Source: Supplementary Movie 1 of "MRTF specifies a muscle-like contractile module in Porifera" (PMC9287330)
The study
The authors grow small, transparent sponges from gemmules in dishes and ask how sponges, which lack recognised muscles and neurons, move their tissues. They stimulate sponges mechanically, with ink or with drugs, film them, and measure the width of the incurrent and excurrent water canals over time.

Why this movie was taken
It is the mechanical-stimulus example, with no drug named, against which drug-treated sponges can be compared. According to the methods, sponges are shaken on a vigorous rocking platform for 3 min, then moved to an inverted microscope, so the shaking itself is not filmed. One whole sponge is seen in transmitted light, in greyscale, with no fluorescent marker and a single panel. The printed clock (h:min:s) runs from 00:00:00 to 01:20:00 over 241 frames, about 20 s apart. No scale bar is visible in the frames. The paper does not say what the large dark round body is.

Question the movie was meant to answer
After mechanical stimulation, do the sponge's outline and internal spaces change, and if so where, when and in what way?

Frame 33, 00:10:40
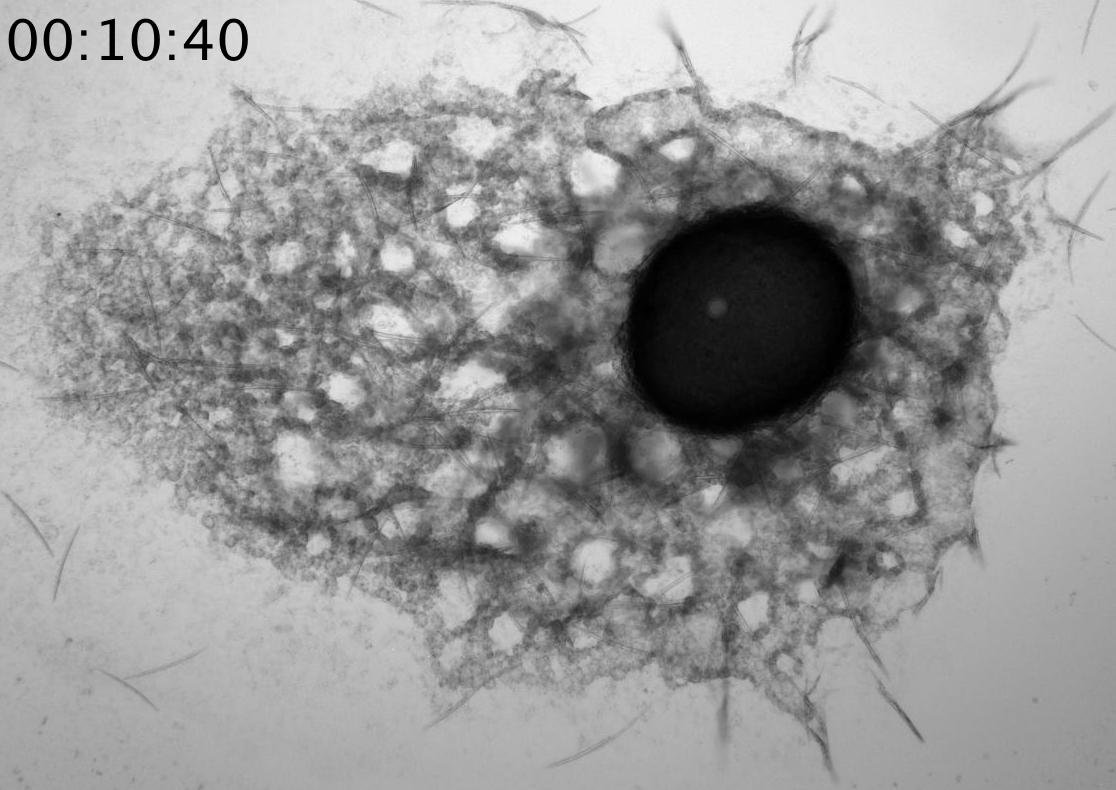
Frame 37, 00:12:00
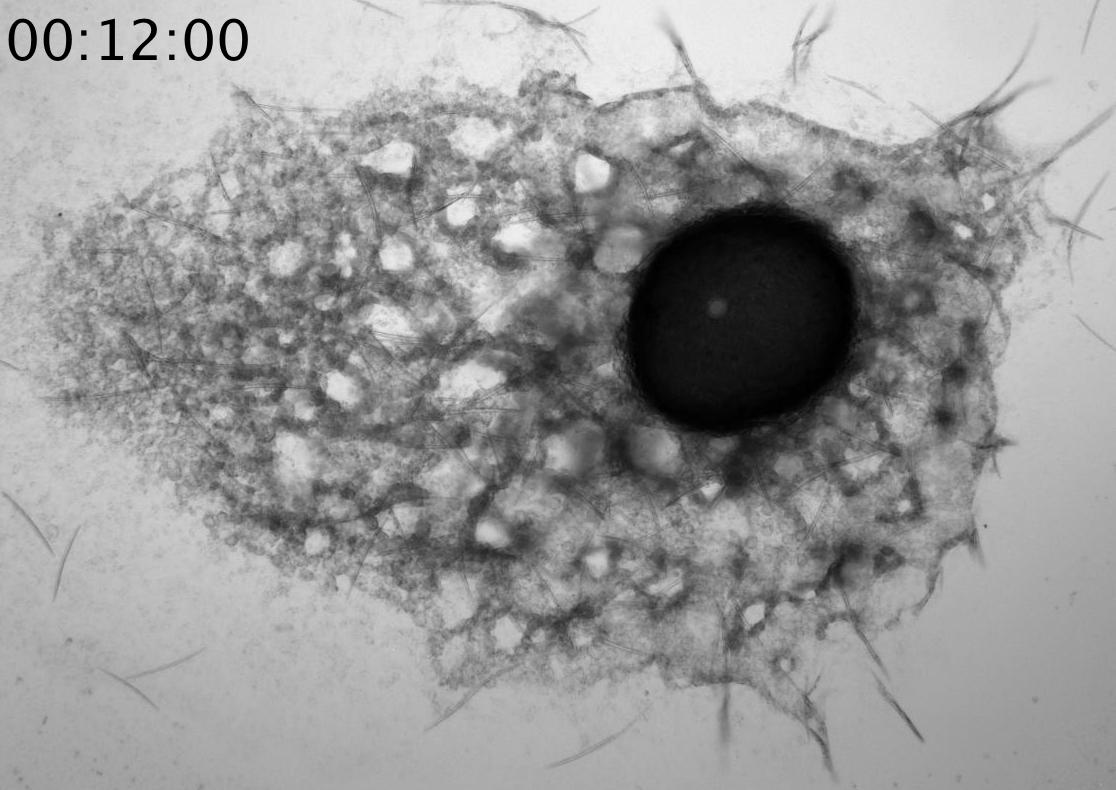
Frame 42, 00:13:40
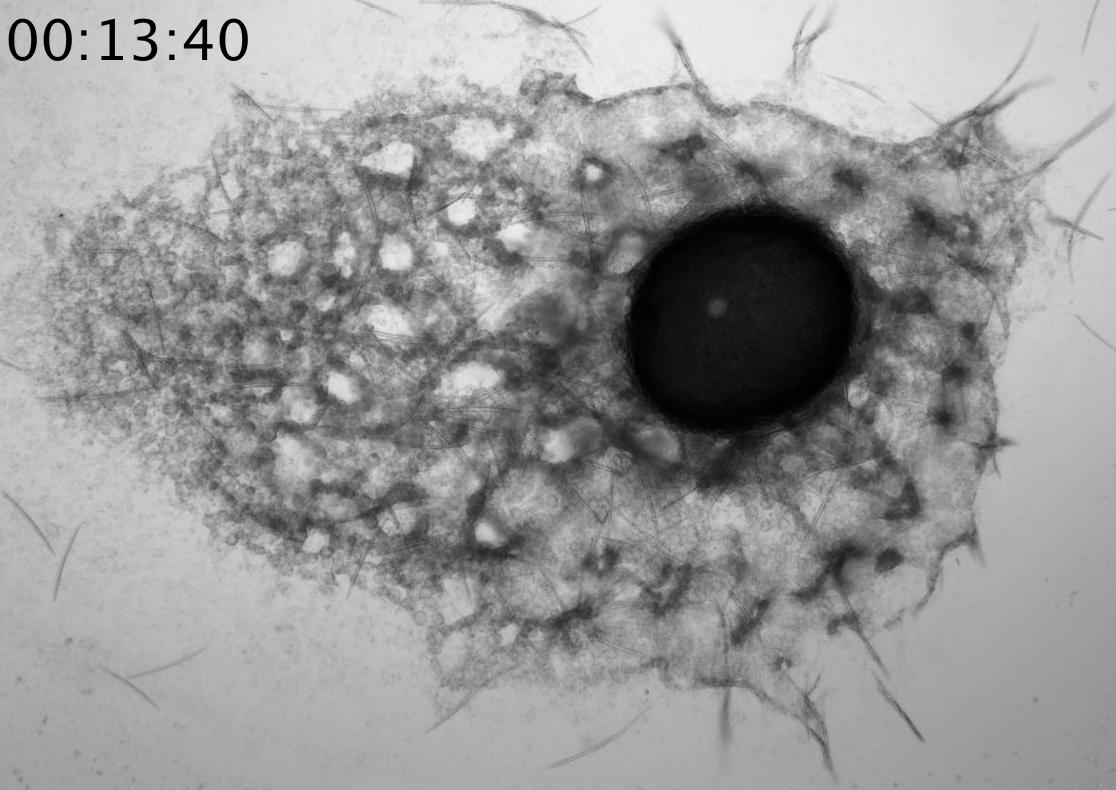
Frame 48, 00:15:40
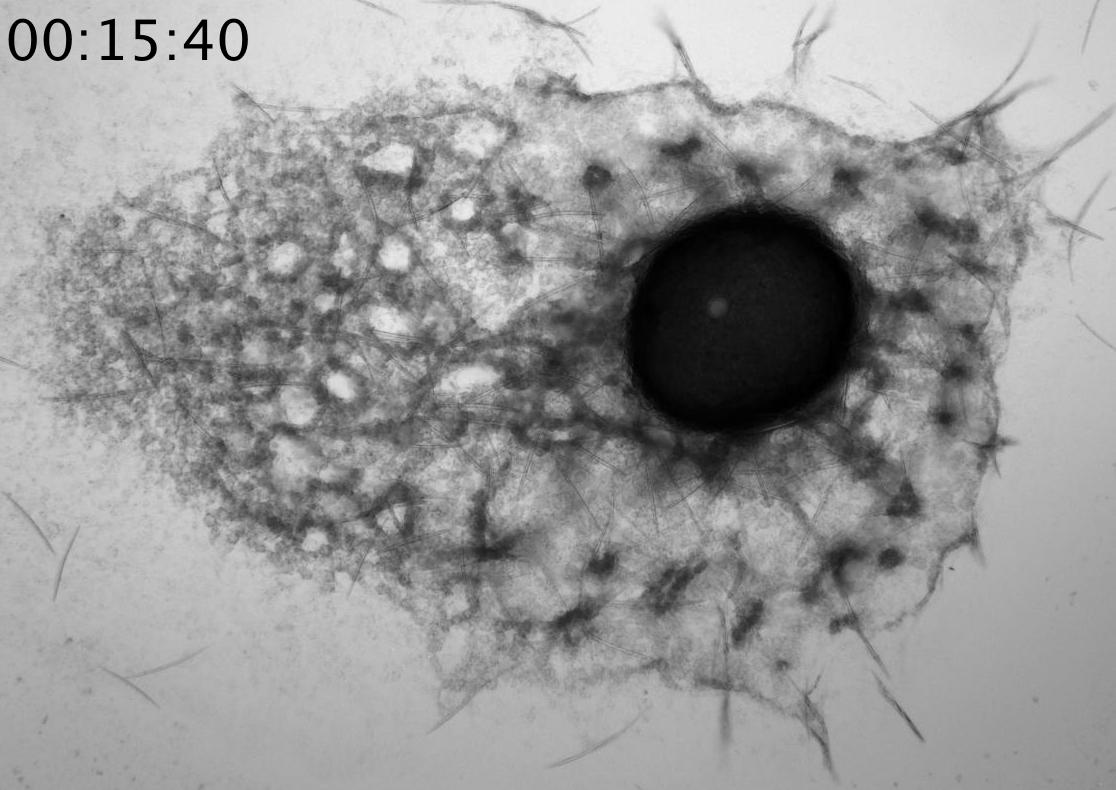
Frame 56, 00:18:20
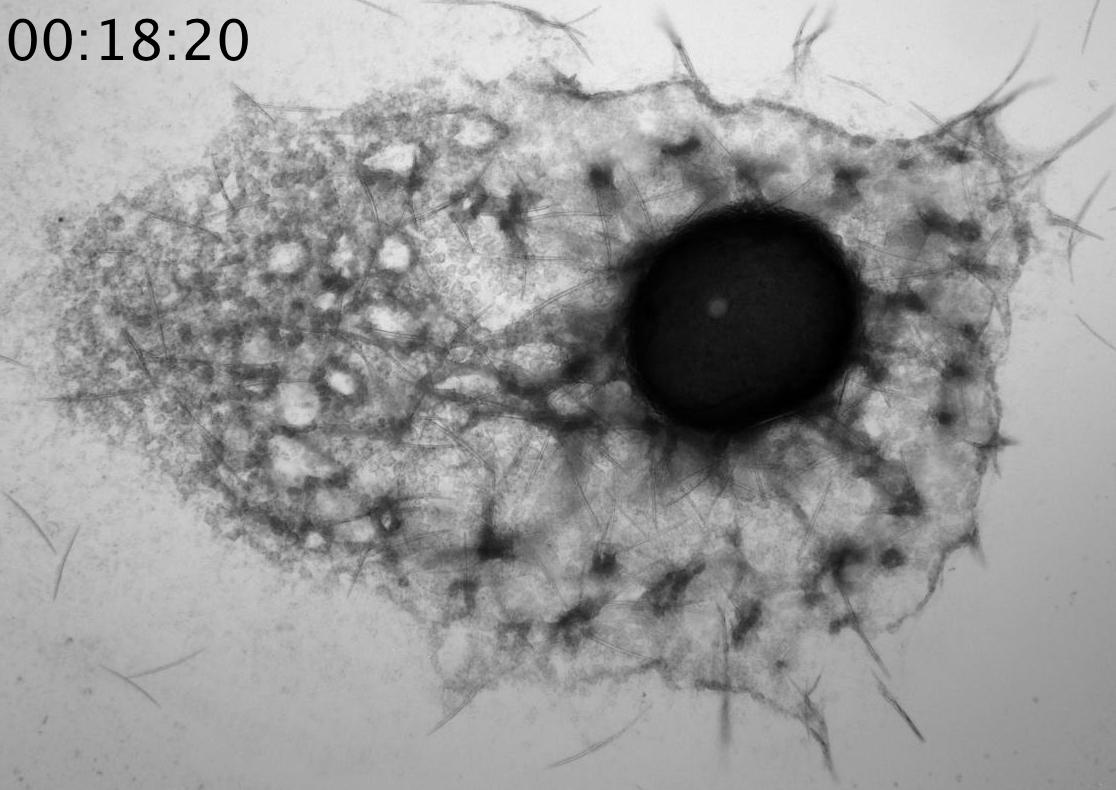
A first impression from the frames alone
The two strong waves close largely complementary canal territories and leave a boundary lumen open in both. Seen: the first wave forms dense knots around the sphere, in mid-body and along the lower far edge. The second forms them mainly in the inner far half and tip and none around the sphere. The largest lower far-half lumen closes only in the first. One round lumen beside the upper mid-body patch narrows but remains open in both, with closed canals on its sphere side in the first wave and on its tip side in the second. Inference: the tissue may hold two partly independent aquiferous modules, or the first wave may leave a refractory state lasting tens of minutes so that the second can only use unspent tissue. These explanations make different predictions about a third wave.

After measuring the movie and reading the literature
A sponge's second squeeze hit mostly spared canals
In one shaken sponge, a first squeeze fully shut 24 of 33 scored canal openings, and a second one about 45 minutes later shut 4 others at the opposite end, although four more openings had also faded from view by then, so the split is not clean.

Two tests the claim needs were not run: blinded scoring and a spatially aware null. No undrugged movie of another sponge was supplied. Everything below concerns one sponge and two events.

A shaken freshwater sponge narrows its incurrent canals while its excurrent canals swell, then reverses. In transmitted light a collapsing canal turns from a bright hole into a dark knot in pale tissue. Did this sponge's two contractions use different parts of the body?

For solid collapse, mostly yes. The first contraction began near the right margin at about frame 29 and spread mainly leftward (50 knots, rho -0.78). By eye it closed 24 of 33 scored lumens. The second, at about frames 177-229, closed 4 of 33, all in the far half; no lumen collapsed solidly in both and 5 in neither.

Much speaks against a clean split. If four sphere-side lumens that faded without a knot count, four are shared and the association goes (p 0.17). Motion in 99 tiles is not anticorrelated and the automatic lumen score shows no relation. Five of 50 first-wave knots lie in the far half, and far-half lumens narrowed then. First-wave-side canals shrink again from about frame 100. The direction of the second event is not established: all 22 candidate knots give a trend opposite to the 13 I picked.

The boundary lumen does stay open in both. It loses about a quarter of its area in the first and over four-fifths in the second, and of five border lumens it alone keeps over 100 pixels throughout at the strict threshold. The lower far-half lumen is pinched in both, not only the first.

The best reading is an incomplete first wave followed by a local contraction in mostly spared tissue. Whether that reflects a refractory state, two modules or coincidence is untested. Far-half pinching in the first wave and the authors' excurrent mask argue mildly against isolated modules; swelling of the mid-body excurrent patch does not help, since it mostly precedes the second knots.

The four other movies are drug-treated and end at 60 min; none shows a second regional event by eye. Fig. 3A reports this sponge's first cycle and stops at 60 min; the second event is not in the passages read. Travelling waves after shaking (PMC11883242) and local contractions in Tethya (PMC1502136) are published. What is left is one example of mostly complementary collapse, a modest lead that a second shake at varied delays could test.

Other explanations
Causes of the restriction, all untested:
1. Coincidence: a local contraction in the thin far end with no memory (about 35%). For: one pair of events; no tile anticorrelation. Against: 0 of 28 solid collapses shared.
2. Refractory state in recently contracted tissue (about 20%). For: 4 of 4 second-wave collapses are in spared lumens. Against: cannot explain why wave 1 stopped; no second shake or third wave.
3. Two partly independent aquiferous modules (about 20%). For: both events fade near the same border. Against: the first wave pinches some far-half canals; Fig. 3A masks draw excurrent branches from mid-body toward the far half. The pale mid-body patch is weak evidence: it swells in wave 1 (0.31 to 0.67), but its second rise (0.17 to 0.50) is mostly complete by frame 152, before the second knots.
4. The far end contracted during the unfilmed shake (about 5%). Against: its lumens are open and steady over the first 8 min.
5. Artefact: under 5% for the knots; more likely for slow fading beside the blurred sphere.
The remainder is for other causes, such as regional differences in excitability.

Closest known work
Nearest opened: PMC11883242 (passages read): in shaken E. muelleri the excurrent expansion starts at one end near the osculum and moves wave-like across the body, so a travelling wave after shaking is known. Left as new: a first wave that largely spares one end and a later one that collapses canals there, in one sponge. PMC9287330 (source, opened): same sponge, first cycle only. PMC1502136 (passages read): Tethya wilhelma contractions start locally and spread, and caffeine gives concurrent local contractions, so regional contraction is known; no complementary pair in the passages read. PMC11058627 and PMC10507823: abstracts in search results only; demosponges as modular animals. Elliott and Leys 2007 was not opened.

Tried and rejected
Texture-loss maps: noisy. Automatic knot score: missed visible collapses because knots shift, and gave no association; kept as evidence against. Fixed-threshold areas: affected by pale tissue and blur, so two thresholds were used. Tile motion above own baseline: 89% of tiles active at some time early and 73% later, so it cannot define territories and does not support exclusivity. Excurrent patch as evidence for shared plumbing: withdrawn as strong evidence because it rises before the second knots.

